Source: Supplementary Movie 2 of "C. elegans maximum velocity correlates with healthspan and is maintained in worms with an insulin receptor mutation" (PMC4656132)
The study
The authors measure how fast worms can move through adult life, in wild type and insulin/IGF-1 signalling mutants. They also ask whether movement assays done on bacteria (the worms' food) report ability to move or the response to food, and test the odorant receptor gene odr-10 in this.

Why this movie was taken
It is the control for a companion movie of daf-2(e1370) insulin receptor mutants treated with odr-10 RNAi; another shows wild type. One daf-2(e1370) worm, grown on OP50 bacteria without RNAi, was picked on day 2 of adulthood to a fresh NGM agar plate with OP50 and filmed immediately for 10 min. Single greyscale view, no fluorescent marker; played 10x faster than real time. No clock or scale bar is visible in the frames supplied. When the worm ran out of view the plate was moved to follow it, so sudden changes of the whole field are not worm movement. A mouse pointer may appear on screen.

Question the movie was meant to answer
How does a control daf-2(e1370) worm move on bacteria over the 10 min after transfer, and does its movement change with time?

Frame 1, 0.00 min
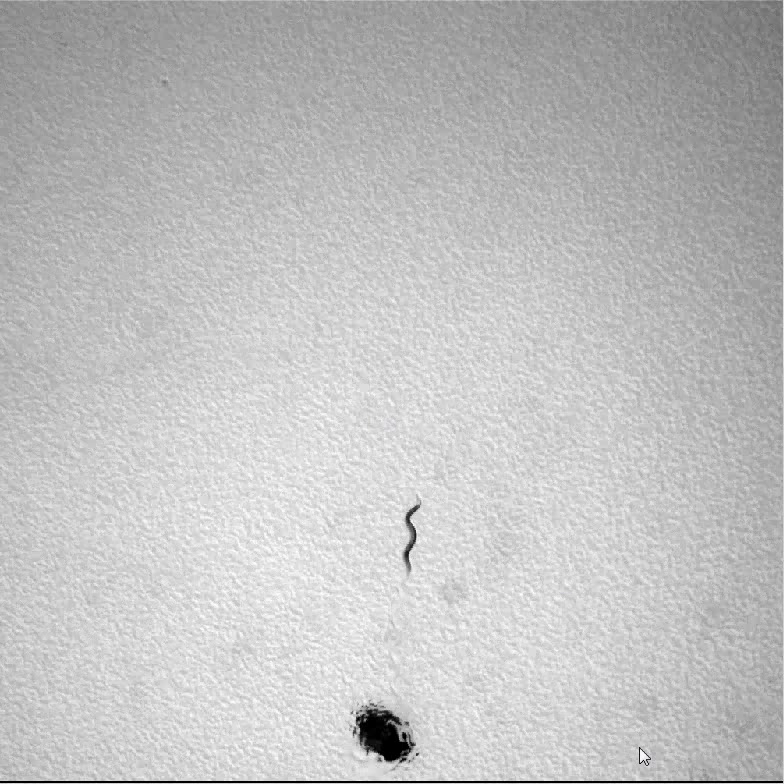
The system is one adult daf-2(e1370) hermaphrodite crawling on agar seeded with OP50, its food. Motor neurons excite body-wall muscle on one side, dorsal or ventral, while inhibiting the opposite side. This bend travels along the body, and wave after wave pushes the worm across the surface. Known work shows that food changes how this machinery is used: sensory neurons and modulators such as serotonin and dopamine slow worms on bacteria and favour dwelling over roaming. ODR-10, the diacetyl receptor in AWA neurons, is one route for sensing bacterial odour. Reduced DAF-2 signalling frees the transcription factor DAF-16 and extends life, but low movement on food could reflect behaviour rather than weak muscle. This control asks how the mutant moves with odr-10 not knocked down, starting just after the disturbance of picking.

The worm now holds a shallow, regular S-shaped posture with alternating bends, so its muscles are patterned for crawling, neither coiled nor limp. A faint track runs from its lower end toward the dark patch, which may be the transfer site or a mark on the plate. If the worm made that track, it has already crawled away and its head is probably the opposite end. One frame cannot give speed.

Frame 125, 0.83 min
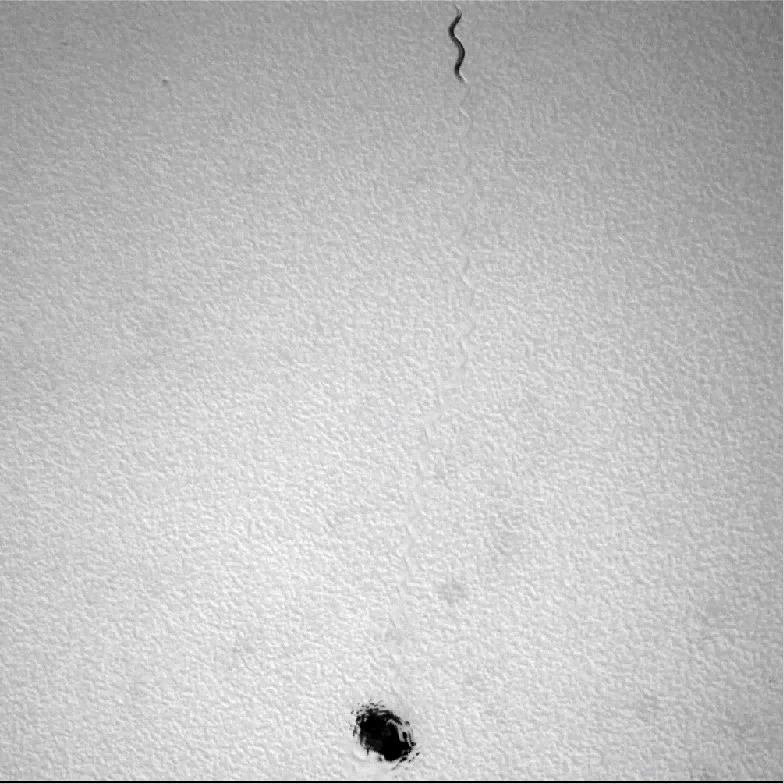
The mutant is roaming forward in a sustained run, so its motor circuit and muscle can drive fast crawling. The dark patch stays fixed while the worm advances about five body lengths between 0.13 and 0.82 min, so this is real travel. The first 8 s or so are a single repeated image, so that stillness is not a pause by the worm. Once the film runs, it covers about 0.15 body lengths per second until about 0.6 min and about 0.08 afterwards. That is a real slowing within the run, but one dip does not make a trend.

The leading end, confirmed as the head, swings aside once near 0.27 min and the worm then resumes a nearly straight course. It leaves a narrow, sinuous groove, which indicates that the body follows the head's path with little slip. Probably the touch of picking aroused the worm. Whether this stretch of agar carries many bacteria cannot be seen, so the run may show arousal overriding food-induced slowing, or simply crawling on sparse food.

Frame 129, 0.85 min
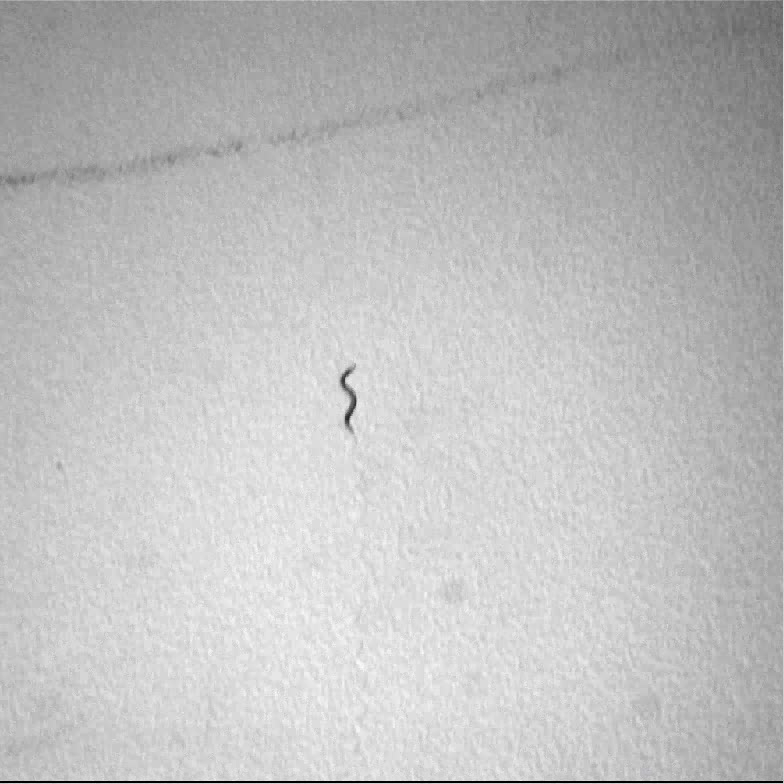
The mutant is still on its forward run. Just before the plate was shifted, its head advanced about a fifth of a body length with the body wave intact, and afterwards it holds the same S-shape, with a fresh groove trailing from its tail. The large jump of worm and background comes from the plate being moved, so speed cannot be read across it. The unbroken posture suggests that this disturbance triggered no reversal or coiling, though only about a second has passed.

The shift brings into view a dark, uneven line nearly three body lengths ahead of the head. It is probably the edge of the OP50 lawn, where bacteria grow thicker, although a mark on the plate would also fit. In other work, worms often slow, turn back or linger at a lawn border, using sensory cues such as food and oxygen. If this is the border, the worm's behaviour there could reveal its response to food rather than its capacity to move.

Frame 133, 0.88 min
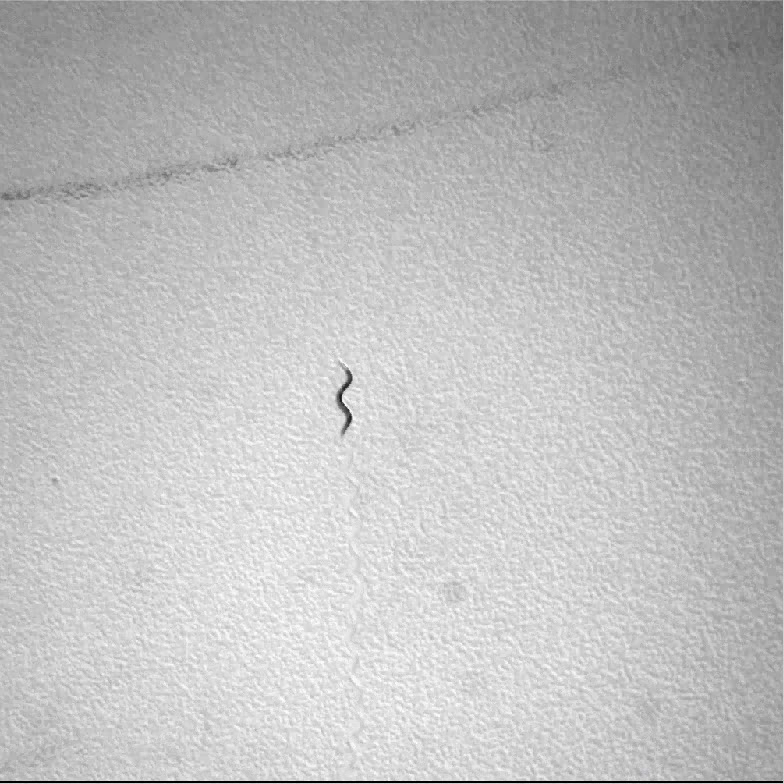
The mutant keeps crawling forward through the plate adjustment, with its motor rhythm uninterrupted. Each bend has reversed side along the body, consistent with half a wave cycle passing from head to tail as dorsal and ventral muscles swap contraction and relaxation. The plate was still settling, so the worm looks stationary in the field. Against the dark line, however, its head has advanced about a quarter of a body length in roughly 2 s. That is close to half its body wavelength, as expected when the body slides along its own groove with little slip. The speed is at least that of the later part of the run, so I see no new slowing.

The possible lawn border is now about two and a half body lengths ahead, with no sign yet of turning or reversal.

The dark patch left the view when the plate moved, so it is a feature of the plate. The faint round spot behind the worm is a different structure; it stayed put through the shift and is probably in the optics.

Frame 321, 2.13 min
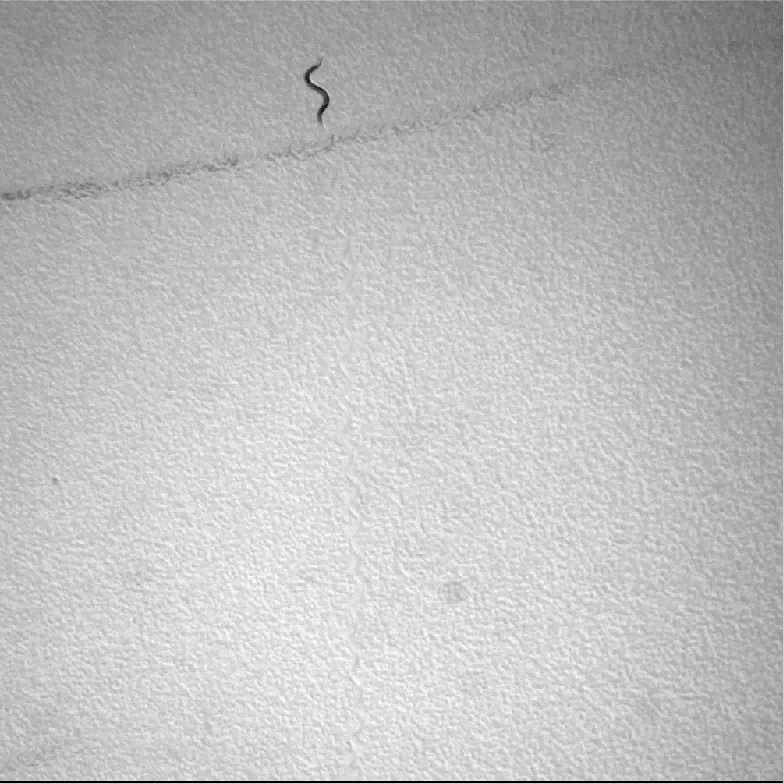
The mutant switches abruptly from running to dwelling once it crosses the dark line, most likely because it has entered the OP50 lawn and its sensory circuits detect food. It ran up to and over the line at about 0.12 body lengths per second, straddled it at 1.30 min, and had pulled nearly its whole body across by about 1.37 min, where the run stopped. Over the next 45 s it gained at most a quarter of a body length. It reversed about a tenth of a body length near 1.47 min, edged forward until 1.86 min, backed up about as far again by 1.92 min, then edged forward. Its bends remain well formed, so a sudden loss of muscle capacity is unlikely.

In other work, dopaminergic CEP neurons respond as worms enter a bacterial lawn and slow them (PMC4872038), and daf-2(e1370) worms crawl about three times slower on food than five minutes after leaving it (PMC4875951). Arousal from picking wearing off, or lingering just outside a lawn, remain possible: the agar looks alike on both sides, so which side carries the bacteria is inferred from the slowing.

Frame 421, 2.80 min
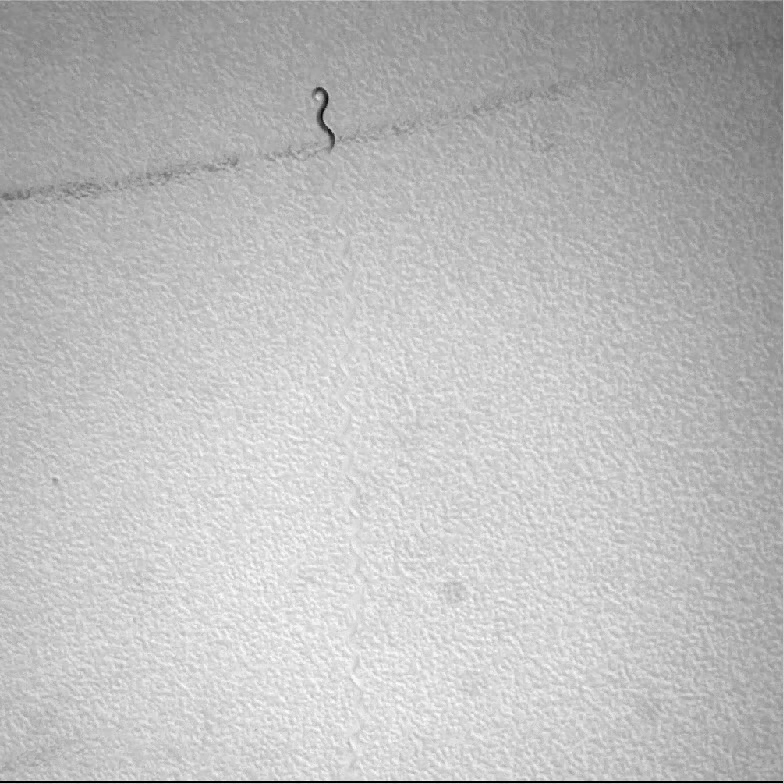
The mutant is now dwelling just inside the probable lawn edge, shuttling back and forth while its head keeps exploring. Between 2.13 and 2.36 min it reversed about a quarter of a body length, bringing its narrow tail back to the dark line. After a short forward step it backed up again at 2.56 to 2.59 min and near 2.74 min, so that by 2.73 to 2.78 min the tail tip pokes out past the line. In other work, reversals come from interneurons such as AVA driving the backward (A-type) motor neurons.

The mid-body keeps nearly the same S-bends as it slides along its own path. Meanwhile the head swings to one side, reaches out and partly straightens, swings back, and from 2.78 min curls into a tight hook. Nerve-ring motor neurons can bend the head and neck without sending a wave down the body, which probably allows local sampling or feeding; pharyngeal pumping is not resolved. The hook could also begin a turn.

These repeated short reversals and the active head argue against paralysis. Slow movement with frequent reversals is what other work calls dwelling (PMC3610905), although the generally slower crawling of daf-2(e1370) on food (PMC4875951) could contribute.

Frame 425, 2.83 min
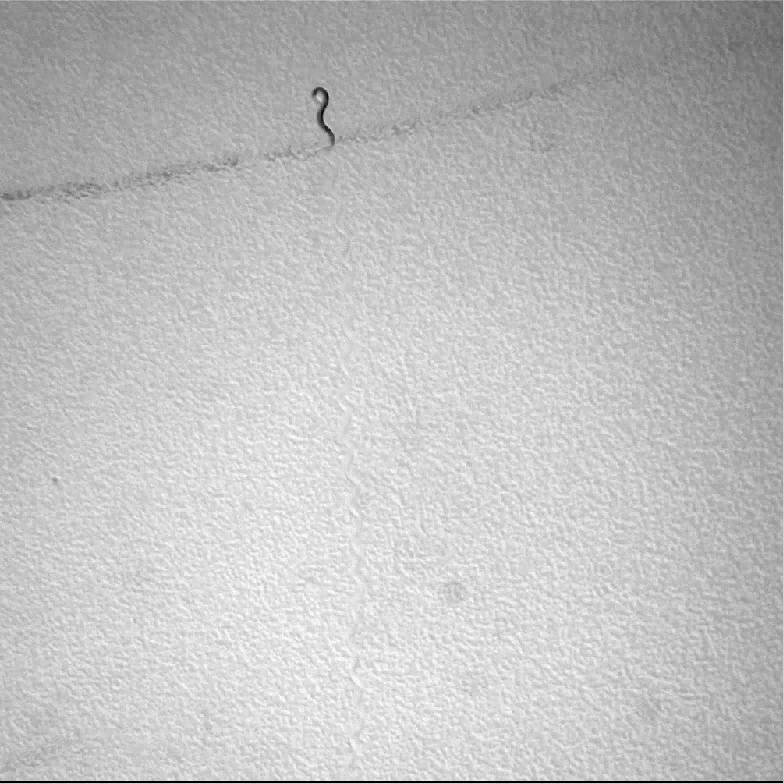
The mutant starts to slide forward around its hooked head. Over these 2 s the tail draws off the line by a little under a tenth of a body length while the head hook tightens and its tip creeps back toward the body, and the mid-body bends stay on the same path. Tail and head therefore move together along the body's own track, as in weak forward drive led by the head.

The step is still slower than the run, and 2 s cannot separate a short creep with a curled head from the opening of a deep turn. A hook that tightens while the body begins to follow it favours a turn over feeding in place.

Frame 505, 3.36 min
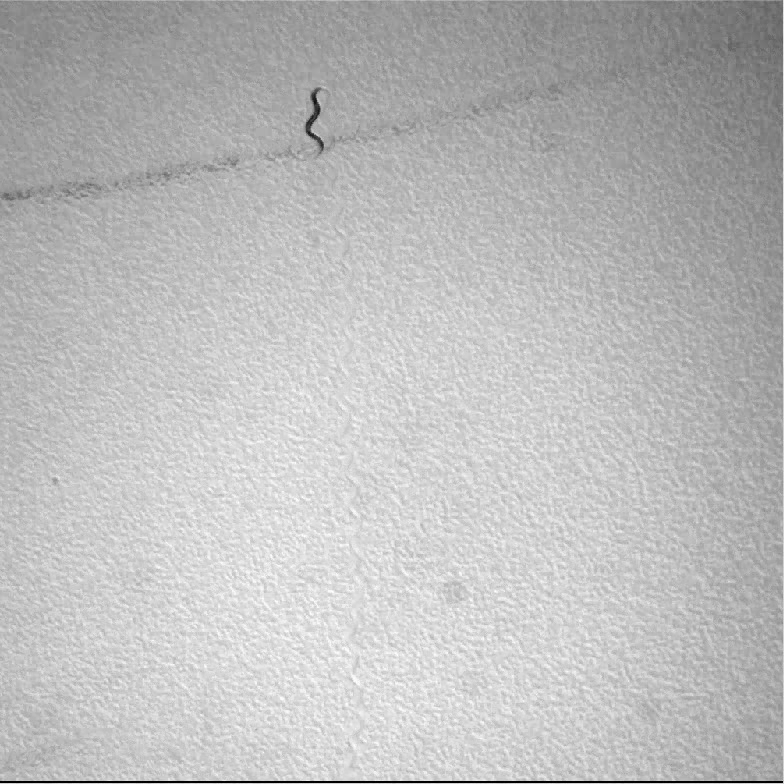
The mutant completes an omega turn, reversing its heading, so its head now leads back to the probable lawn border. Between 2.84 and 2.88 min it slides about half a body length around the fixed bend, roughly as fast as it ran, and the head passes alongside the rear of the body. It halts in this folded loop until about 2.94 min while the head tip flicks, then resumes. By about 3.06 min the head has reached the line and the thin tail has been drawn around the bend, leaving a hook-shaped groove. The head and tail can be followed throughout, so this is a change of heading rather than folding and uncurling.

In other work, an omega turn starts with a sharp head bend as forward movement resumes, helped by tyramine inhibiting the RME head motor neurons (PMC6062986); SMD and RIV neurons also contribute. Whether this bend is ventral cannot be seen.

From 3.09 to 3.36 min the worm stays at the line, only sliding back about a tenth of a body length near 3.16 min and forward again by 3.34 min. A fast, deep turn followed by near-stillness argues against lost muscle capacity. The worm may be stopping as its head senses the edge of food, although spontaneous daf-2 quiescence also fits.

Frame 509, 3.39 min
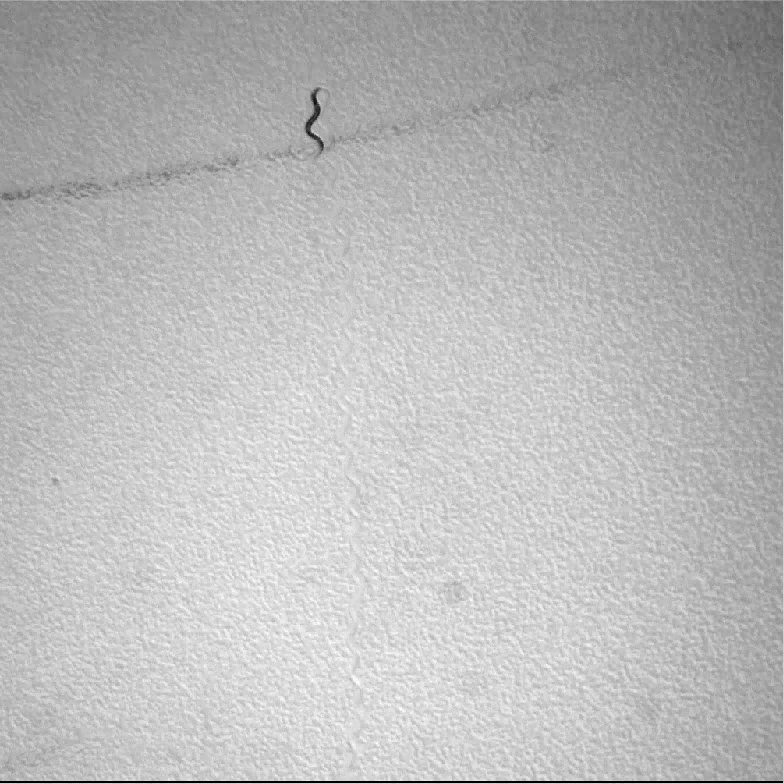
The mutant stays paused at the probable lawn border. Over these 2 s its S-shaped bends and both ends stay in place, with the head still at the line and the tail just clear of the hook-shaped groove. The pause is short so far, since the body last slid forward slightly at about 3.34 min. During its run, this worm would have moved about a quarter of a body length in 2 s, so the travelling wave is now essentially stopped.

The cause of the pause remains open: dwelling on food, sensing the border and spontaneous daf-2 quiescence all fit, and pharyngeal pumping, which could help separate feeding from quiescence, is not resolved. A held shape also says little about muscle activity, because the groove and surface film can hold a relaxed worm in its last posture.

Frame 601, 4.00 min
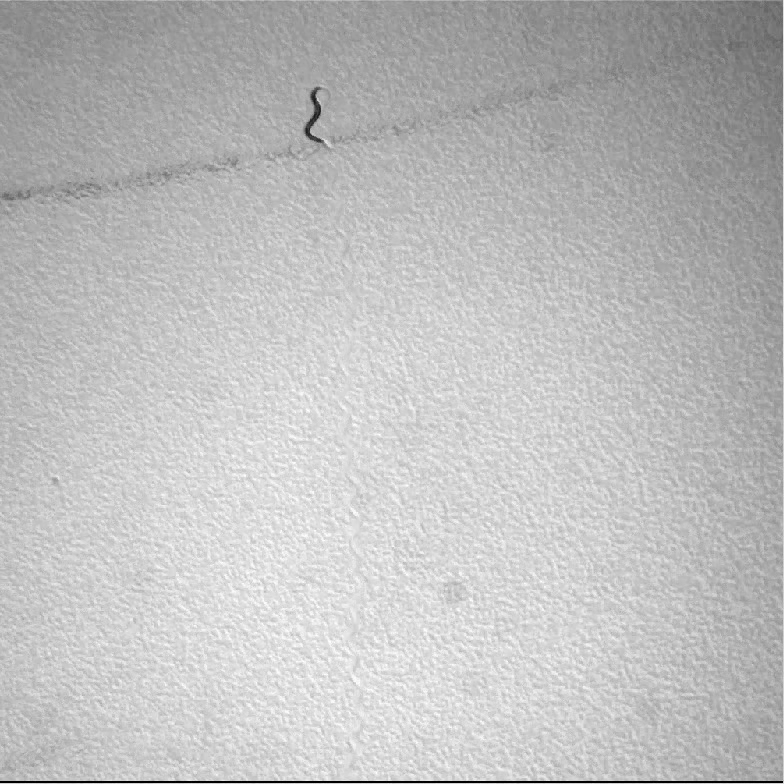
The mutant is still dwelling at the probable lawn border, but it is not fully quiescent: its whole body shuttles by about a tenth of a body length. At 3.40 to 3.44 min it reverses, the tail slipping back into the hook-shaped groove while the head pulls in to the line. It then creeps forward, and between about 3.6 and 3.9 min the head reaches across the line as the tail comes out of the hook. At 4.00 min it draws back slightly at both ends. The worm makes no net progress over 37 s.

Because both ends slide together along the body's own track, forward and backward drive are probably alternating weakly here, with head motor neurons adding sideways bends at the line.

That favours food-related dwelling or border sampling over the full daf-2 quiescence I considered earlier, though quiet bouts of 10 to 15 s between the slides remain possible. Feeding is still unresolved.

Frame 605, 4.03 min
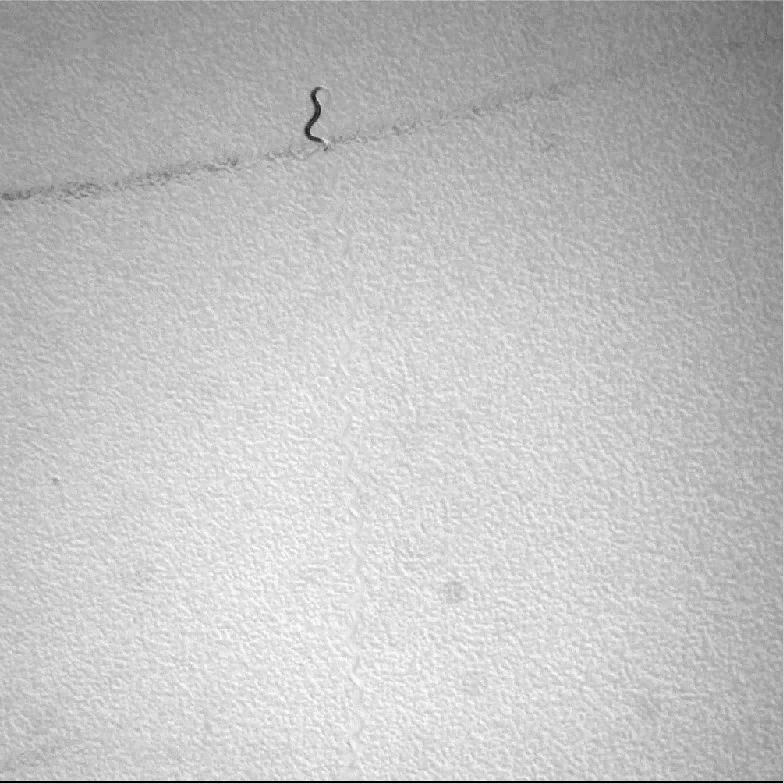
The mutant's body stays parked at the probable lawn border, with no step, turn or travelling wave over these 2 s, but its head is not still. Just after the small withdrawal at 4.00 min, the head tip bends down past the line by a few hundredths of a body length. The mid-body bends keep their places and the thin tail stays at the start of its hook-shaped groove.

During its run this worm would have moved about a quarter of a body length in the same time, so forward drive remains weak or off. A head that moves again within seconds of withdrawing argues against the start of a quiet bout and fits continued border sampling, though the film does not show whether the worm is feeding.

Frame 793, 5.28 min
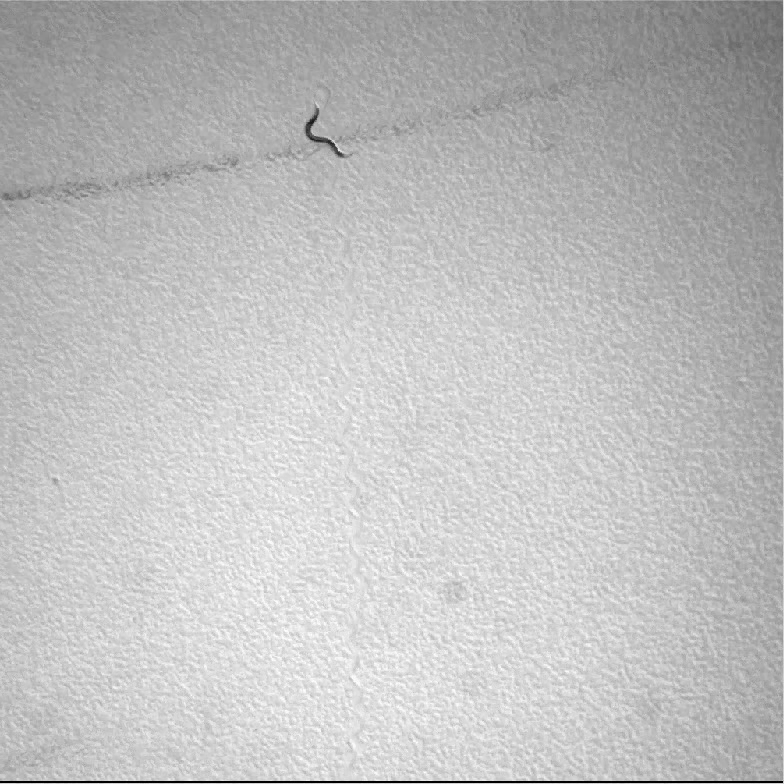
The mutant first lunges and recoils at the probable lawn border, then carries its head back out across it in a slow forward creep. From 4.04 to 4.13 min it slides forward with a curled head tip leading past the line. At 4.15 to 4.18 min it reverses about a quarter of a body length, at roughly a tenth of a body length per second, and the tail runs back into its hook-shaped groove. It then creeps forward until about 5.14 min, takes one quicker step to 5.22 min and slips back about a tenth of a body length by 5.28 min. The net gain over 75 s is only about 0.3 body length, more than ten times slower than its run.

The tail slides out of its hook and leaves the groove empty, so the body is following its own path rather than just poking out its head.

The forward circuit, in other work AVB interneurons driving B-type motor neurons, is probably weakly active, broken by brief bursts of backward drive. Food-related dwelling with border probing still fits best, since the worm travels without leaving the edge. The brisk recoil shows that it can still move nearly as fast as on the run.

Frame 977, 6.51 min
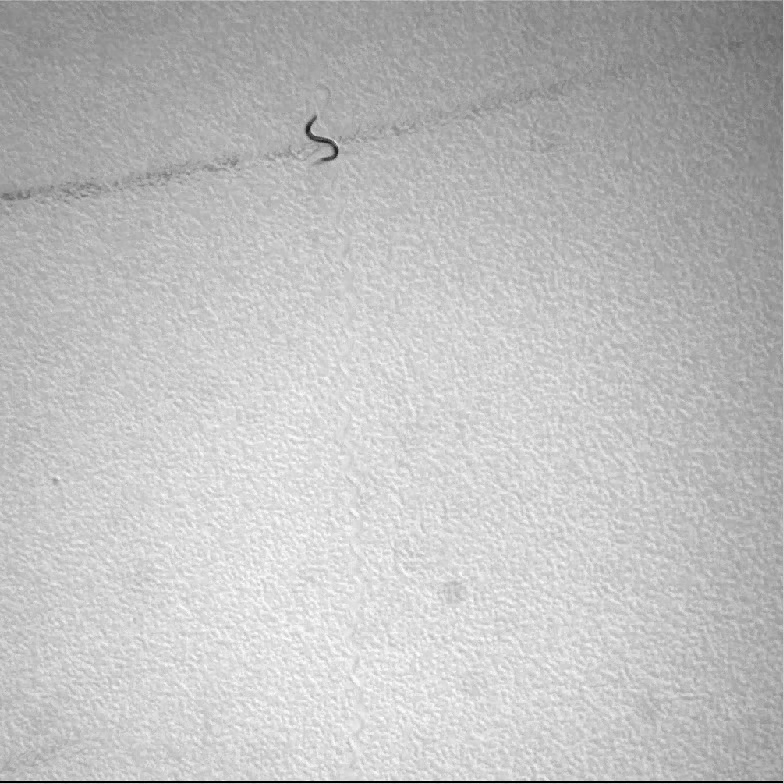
The mutant is still dwelling at the probable lawn border, creeping forward in short steps while its head searches just beyond the line. By 5.49 min the head has bent away from its straight exit path, and by 5.69 min it reaches farther out as the thin tail slides forward along the body's track. Both ends draw back slightly at 5.89 min, a small reversal, before the worm edges forward again. By 6.10 min its head is hooked back beneath the body, and it holds this posture almost unchanged to 6.51 min. The tail gains only about 0.15 body length in 74 s.

Forward and backward drive are probably alternating weakly while head motor neurons steer locally. Curling back instead of leaving fits border sampling, but whether the head senses less food there is a guess. Unlike the earlier hook, this one has not become an omega turn. The last 25 s of near-stillness could also be a quiet bout; feeding remains unresolved.

